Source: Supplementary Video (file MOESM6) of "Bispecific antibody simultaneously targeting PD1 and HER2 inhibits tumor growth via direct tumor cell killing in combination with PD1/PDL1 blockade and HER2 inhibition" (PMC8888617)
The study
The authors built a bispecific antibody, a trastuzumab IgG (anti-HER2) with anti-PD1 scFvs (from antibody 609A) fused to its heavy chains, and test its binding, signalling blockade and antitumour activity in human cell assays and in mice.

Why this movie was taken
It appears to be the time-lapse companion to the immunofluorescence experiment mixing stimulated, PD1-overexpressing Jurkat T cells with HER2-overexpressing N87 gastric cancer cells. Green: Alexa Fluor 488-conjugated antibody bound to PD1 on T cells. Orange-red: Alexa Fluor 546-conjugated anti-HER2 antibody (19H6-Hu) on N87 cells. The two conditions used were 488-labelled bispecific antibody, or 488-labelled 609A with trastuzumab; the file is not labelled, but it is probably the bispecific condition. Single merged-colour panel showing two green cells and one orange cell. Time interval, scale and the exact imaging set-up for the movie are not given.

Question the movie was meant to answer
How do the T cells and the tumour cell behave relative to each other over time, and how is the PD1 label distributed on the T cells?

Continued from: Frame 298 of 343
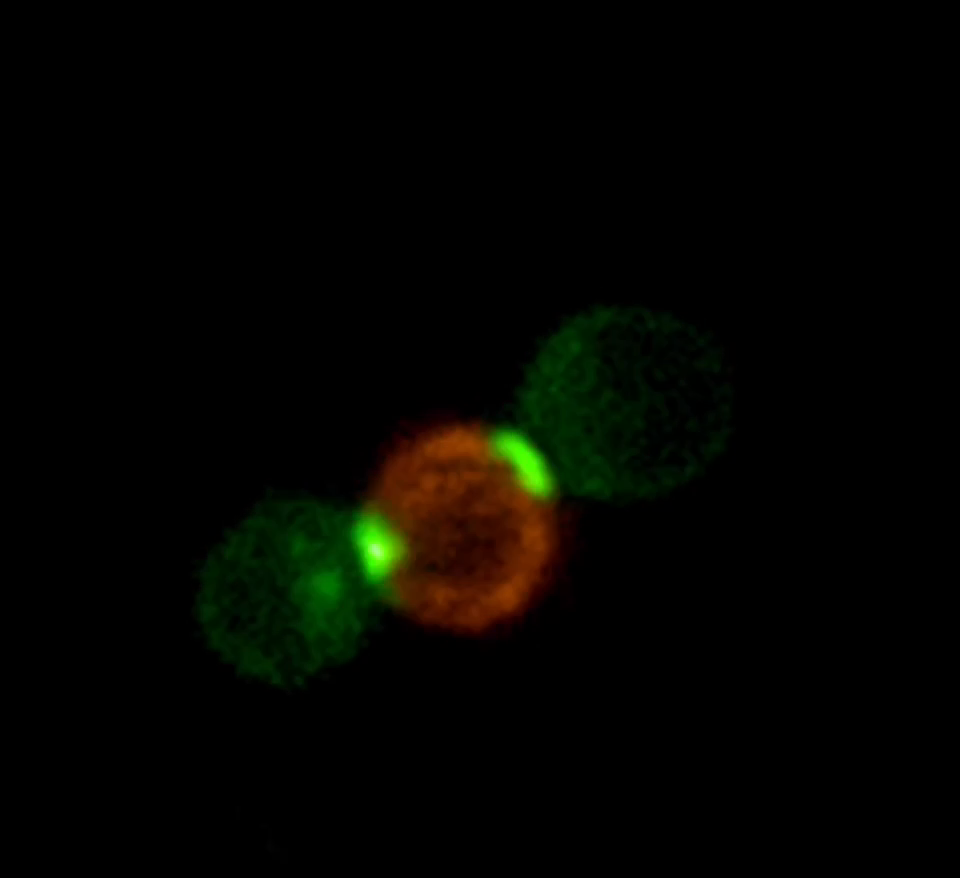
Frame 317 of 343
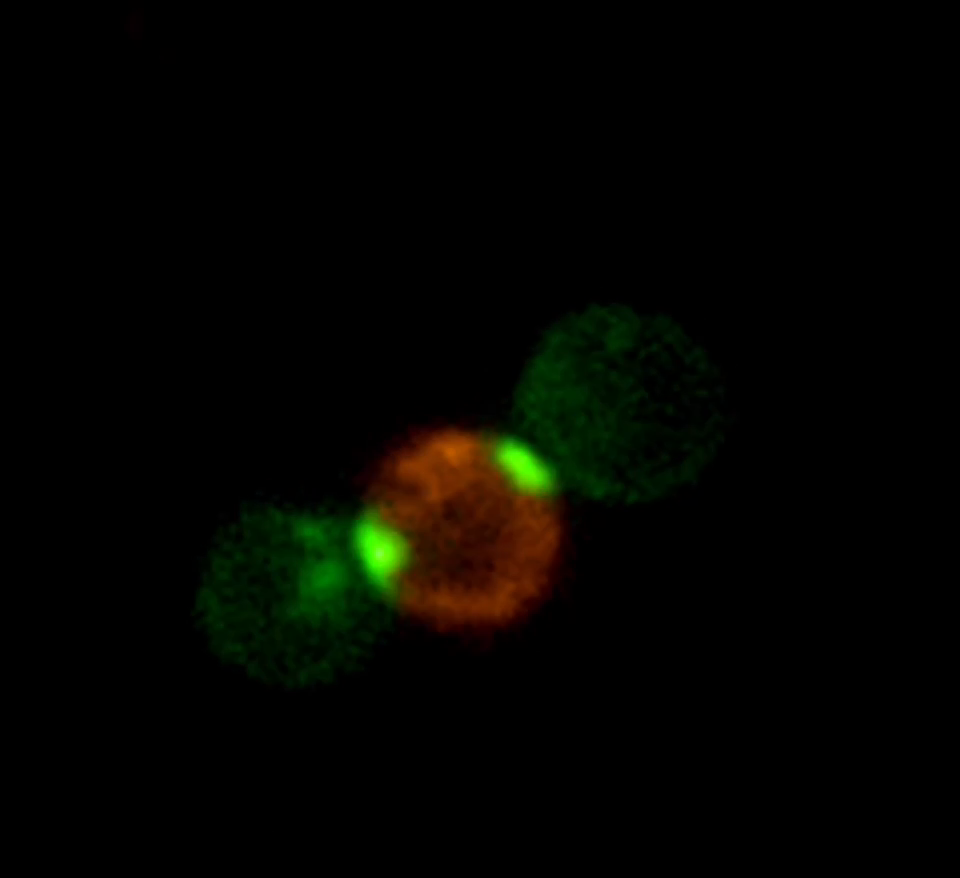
The second T cell is now spreading its PD1 cluster along the N87 cell, in one step after a held image. The spot's centre stays near the display ceiling while the label around it fills in, and the faint tail strengthens along the tumour edge as this T cell's near side broadens against it. That makes last time's tail more likely an early widening of contact than blur. New bispecific bridges to HER2 at the cluster's edge would explain it, with cortical flattening supplying membrane, although a tilted view could also spread the signal. Its inner label forms a second, weaker patch, both behind the interface, as antibody-carrying endosomes might.

The first T cell's PD1 band becomes shorter, thicker and straighter and loses about a tenth of its total label, while the dim label over its body does not fall and may rise slightly. PD1 stays captured, but compaction and a tilted contact cannot be separated here. HER2 brightens on the tumour surface between the contacts rather than within them, probably through rotation or focus, so it still does not follow PD1.

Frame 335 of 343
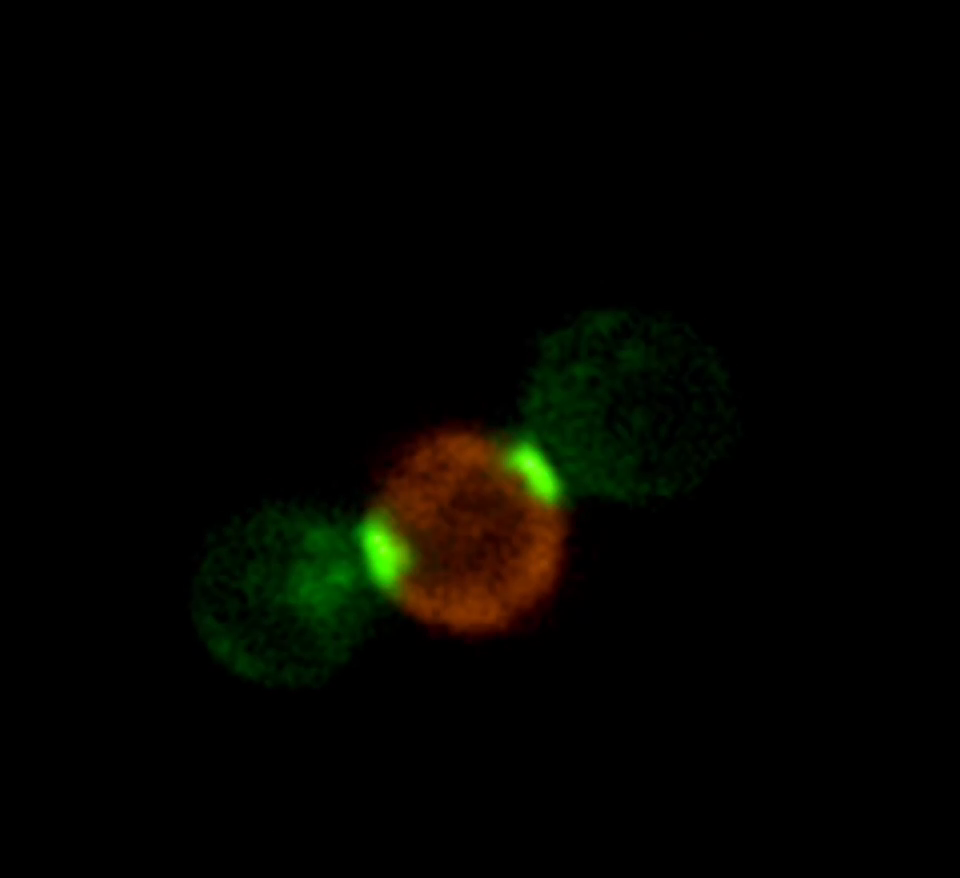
Both T cells keep PD1 concentrated at the N87 cell while their bodies change shape around the contacts, in one step that then holds. The second T cell draws its broadened near side back and tapers toward its PD1 cluster, as cortical tension would do to a cell held at a small adhesion. The cluster becomes a more even, compact band and its tail along the tumour edge recedes, so the widening I favoured last time was transient or a matter of tilt. Its inner label blurs into a broad zone behind the interface, which fits internalised antibody gathered there but does not resolve separate compartments.

The first T cell's band becomes slightly longer and thinner, with a faint extension at one end, so last time's shortening was probably tilt rather than compaction. Its persistence as the body dims still fits PD1 trapped by bispecific bridges to HER2. HER2 loses its patch between the contacts and becomes more even, without enrichment at either.

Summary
PD1 diffuses in the T-cell membrane, so a partner fixed across a contact can trap it. A bispecific antibody could do this by linking PD1 to abundant HER2 on the tumour cell. The movie shows 23 acquired images, each held for about 15 frames. At frame 1, PD1 label is spread over both T cells, and neither has a synapse; HER2 is already brightest on the side facing the second T cell. The first T cell flattens against the N87 cell (frames 41–93), gathers a PD1 spot (frame 104), extends it into a band (frame 128) and forms a bright cap (frame 148). The second T cell protrudes and retracts, makes or nearly makes a first touch (frame 61), separates, and leaves or keeps PD1 label at the tumour edge. It joins by frame 162, then forms a band (frames 182–215). Both contacts persist to frame 335, by which time they hold about half and two fifths of the visible PD1 label of the first and second T cell, against a few per cent or less at the start. Label over the far T-cell bodies falls by about 70%, and the contact gain accounts for only a third or so of the visible loss. HER2 never gathers clearly with PD1. The N87 cell's visible section shrinks by about a fifth between frames 75 and 162, through focus, rounding or contraction. Trapping by bispecific bridges fits best, but membrane overlap, active transport, focus and bleaching may contribute.

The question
The movie clearly answers how the cells behave and where PD1 goes, but only partly explains why. Two separate T cells attach to one tumour cell one after the other and stay attached, while PD1 label changes from a whole-cell distribution (frame 1) to a spot (frame 104), then to strong accumulation at both contacts (frames 182, 258 and 335). Contact brightening while the bodies dim argues against bleaching or focus alone. The two companion movies show the same accumulation at T cell–tumour cell contacts, also spreading from a spot; in one, a T cell touching no tumour cell keeps a rounded, unpolarised label and loses only about a fifth of it, while the far side of an attached neighbour loses about half. Contact therefore probably drives much of the redistribution. The movie cannot show that the bispecific antibody causes it: the condition is unlabelled, no movie is identified as the 609A-plus-trastuzumab comparison, and only three cells are followed here. With another PD1/HER2 bispecific, activated T cells and N87 cells formed doublets, but not with the two parental antibodies together (PMC10602533). Held images and an unknown interval prevent rates, and T-cell activation or killing is not measured.

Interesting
First, PD1 gathers without matching HER2 enrichment (frames 128–335). At frames 182–258 HER2 is even dimmer at the contacts than on the free rim, by roughly a quarter at the first and a third at the second. HER2 may be abundant enough to trap PD1 without moving, and tilt, crowding or local HER2 loss may lower its signal; late bright cores reach the display ceiling and cannot be read. I am moderately sure of the pattern, less of its cause. Separate-channel z-stacks, HER2 photobleaching recovery and cells with graded HER2 levels would test this.

Second, the second T cell's inner label comes to lie behind its contact: its two halves are about equal until frame 182, but by frame 335 the contact-facing half is about two and a half times brighter. In T-cell synapses the centrosome and endosomes turn toward the contact and recycle receptors there (PMC6616304), so antibody-carrying endosomes may polarise here too, possibly recycling or degrading PD1. Confidence is moderate for the position and low for the cause, because focus and glow from the contact vary. Rab5, Rab11 and centrosome markers, with acid stripping of surface antibody, would help.

Third, a PD1 signal appears at the tumour edge with the first touch (frame 61), remains after the gap reopens (frame 93), strengthens across it (frames 104–128), becomes a distinct spot (frame 148), then joins the T-cell edge (frame 162). Equally HER2-bright surface nearby lacks it, so spectral overlap is unlikely. A thin membrane tether could guide re-attachment; transferred antibody or membrane is possible. Confidence is moderate that the signal is real and low on its cause. Fast three-dimensional imaging with a T-cell membrane dye would distinguish them.

